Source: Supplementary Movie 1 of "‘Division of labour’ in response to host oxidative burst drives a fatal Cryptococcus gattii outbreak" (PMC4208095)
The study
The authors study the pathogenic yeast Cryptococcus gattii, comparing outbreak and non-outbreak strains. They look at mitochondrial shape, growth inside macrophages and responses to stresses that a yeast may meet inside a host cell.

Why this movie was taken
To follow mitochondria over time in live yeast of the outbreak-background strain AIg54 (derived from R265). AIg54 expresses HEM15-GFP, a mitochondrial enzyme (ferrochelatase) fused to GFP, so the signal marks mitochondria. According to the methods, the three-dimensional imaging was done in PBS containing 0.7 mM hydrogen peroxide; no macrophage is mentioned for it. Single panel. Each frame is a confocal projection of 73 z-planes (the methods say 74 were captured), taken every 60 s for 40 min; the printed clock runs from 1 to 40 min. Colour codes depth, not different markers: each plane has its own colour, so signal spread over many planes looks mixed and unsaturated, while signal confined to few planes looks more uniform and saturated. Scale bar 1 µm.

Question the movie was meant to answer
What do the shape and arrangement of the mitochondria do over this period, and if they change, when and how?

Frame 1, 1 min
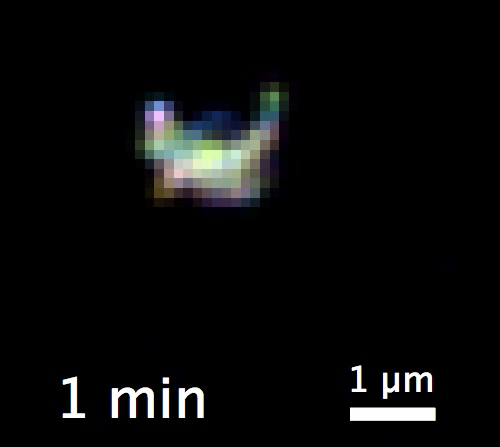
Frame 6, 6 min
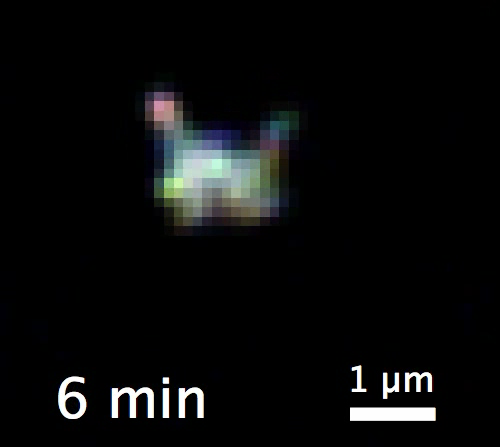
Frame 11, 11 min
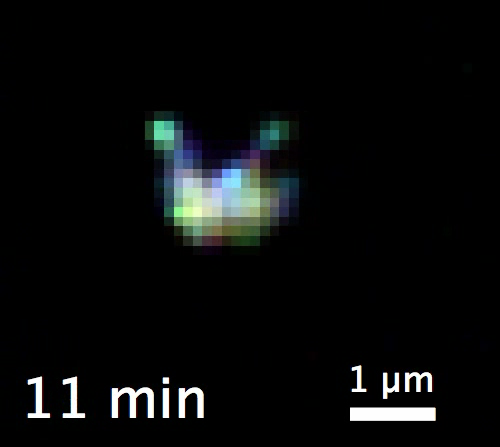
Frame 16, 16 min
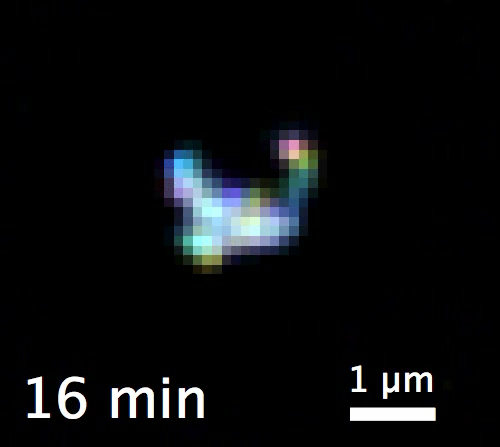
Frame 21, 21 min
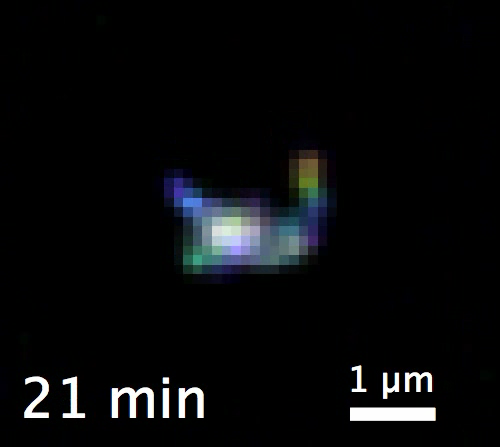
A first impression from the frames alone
Compact mitochondrial cup opens into slender branched tubules in peroxide, not fragments. The frames show a thick, depth-mixed cup at 1 min, a curved tubule at 24-25 min, thin branches at 27-35 min and slender tubules at 40 min. No general fragmentation appears. Oxidative stress often promotes mitochondrial fission, although sublethal stress can drive elongation or hyperfusion in some other cells. A resistant yeast that unpacks stacked mitochondria into tubules within tens of minutes would be notable. Unfolding without fusion, cell tilt and loss of material from the stack remain alternatives.

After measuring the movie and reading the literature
Yeast mitochondria thin out; possible depth drift confounds
In the one peroxide-treated yeast cell filmed, the mitochondrial signal goes from a thick cup to thinner branches over 40 minutes, as its authors reported, but the depth colours suggest the signal also slides through the imaged slab, so this movie alone cannot prove that mitochondria reshaped into tubules.

The tests that would settle this finding, raw z-stacks, a fixed depth landmark and an untreated cell, are not available; there is one movie of one cell.

The first reader saw a mitochondrial compartment that starts as a thick cup and ends as slender branches in peroxide without breaking up. The thinning is there. Between the first and last ten minutes maximum width falls from 1.00 to 0.78 µm and solidity from 0.77 to 0.66, and the signal is one object in 38 of 40 frames, with possible beading at the end. But the network does not clearly lengthen or branch: area is flat, and skeleton length and end points rise only slightly. The left arm fades at 23-25 min and an arm then reappears on that side, so this is not smooth opening.

This is the source paper's own headline. Fig. 2a prints the same series, the legend calls it tubularization, and the Methods say peroxide was added to induce it. In populations, 42.8% of outbreak yeast are tubular in peroxide against 5.7% of non-outbreak yeast, scored after 24 h. Other yeasts fragment in peroxide: C. neoformans at 3 h and baker's yeast.

What the pixels add is a caution. Colour encodes depth, and both arm tips pass through the palette in the same order, the left ending violet at 23 min, where it fades, the right by 37-40 min. Over the whole body, red patterns anticipate green and green anticipate blue beyond 150 frame shuffles. The object also slides about 2 µm sideways. One reading is that the cell or focus drifts and part of the network leaves the imaged slab. A rigid model object drifting this way also becomes thinner and more saturated in colour, the legend's sign of tubular mitochondria, though I chose its shape and speed.

A stricter test gave weaker support. With the slow colour trend removed, 11 of 18 fixed blocks showed both lags in the drift direction, 2 showed both reversed and 5 were mixed; only 8 beat their own null, and the left half showed no lag in minutes 14-26. The direct red-to-blue lag is negative at short delays, and the late left arm changes colour against the trend. So some real movement or tilt is likely, and I put drift as a substantial cause at 0.6 and as nearly the whole cause at 0.2.

Thinning is seen. Elongation is unconfirmed. Drift, tilt, flattening and fusion as causes are untested. Peroxide-driven tubularization rests on the paper's counts and cannot be decided from this cell.

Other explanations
1. True peroxide-induced tubularization as the main cause in this cell, the authors' reading: about 0.3. For: thinning and lower solidity; the contrary block results above allow real remodelling; in populations 42.8% of outbreak yeast are tubular in 0.7 mM H2O2 (3,828 scored) against 5.7% of non-outbreak (3,402) and 1-3% in unstressed controls. Against: no gain in area and no convincing gain in length; the counts were made at 24 h, not 40 min. The deciding test, an untreated cell, is missing.
2. Unfolding or flattening into one plane without fusion. For: late colours are mostly blue/cyan. Against: projected area does not grow and the left tip fades at violet. Needs raw stacks.
3. Tilt or rotation as main cause: about 0.15. For: arms change angle; left and right halves show the lag at different times. Against: the 2 tips pass in the same direction, where simple tilt would send opposite sides opposite ways. Not excluded.
4. Fusion. Untested: no content-mixing marker, arms a few pixels wide.
5. Bleaching or display scaling. Total signal is only about 9% lower late than early; red falls while blue rises, unlike bleaching. But up to 3,602 clipped pixels (frame 39) make intensity-based volume unreliable.

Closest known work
PMC4208095 (opened; source) is the nearest: same cell, same claim, with population counts. What remains beyond it is only the unproven drift caution. PMC6222134 (opened, passages): C. neoformans in 1 mM H2O2, 50% fragmented and 2% tubular at 3 h, later recovering toward tubular; different species, dye-stained populations. PMC3764205 (opened, passages): inheritance of C. gattii tubularization in macrophages; no peroxide movie in the passages. PMC13470552 (opened, passages): S. cerevisiae mitochondria fragment in H2O2. PMC5908794 (opened, passages): division-of-labour follow-up on vesicles; mitochondria found only in its references. PMC2722359 (the original 2009 report): could not be opened.

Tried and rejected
First masks included the clock and scale bar; those shape columns were discarded and rerun (a check replaced by 9). Registration failed once and was rerun (25). The automatic tip finder sometimes landed on an arm (for example frame 17 right, 24-25 left), so tip sequences rest on runs agreeing with the pictures. Hue change from warm pixels is strongly positive but biased toward the common blue, so not used as proof. The shuffle test does not keep the slow colour trend, so a detrended fixed-block test was added; it weakened the drift claim (11 of 18 blocks) and I lowered the probability from 0.7 to 0.6. The focus-drift literature search gave no paper on this movie.

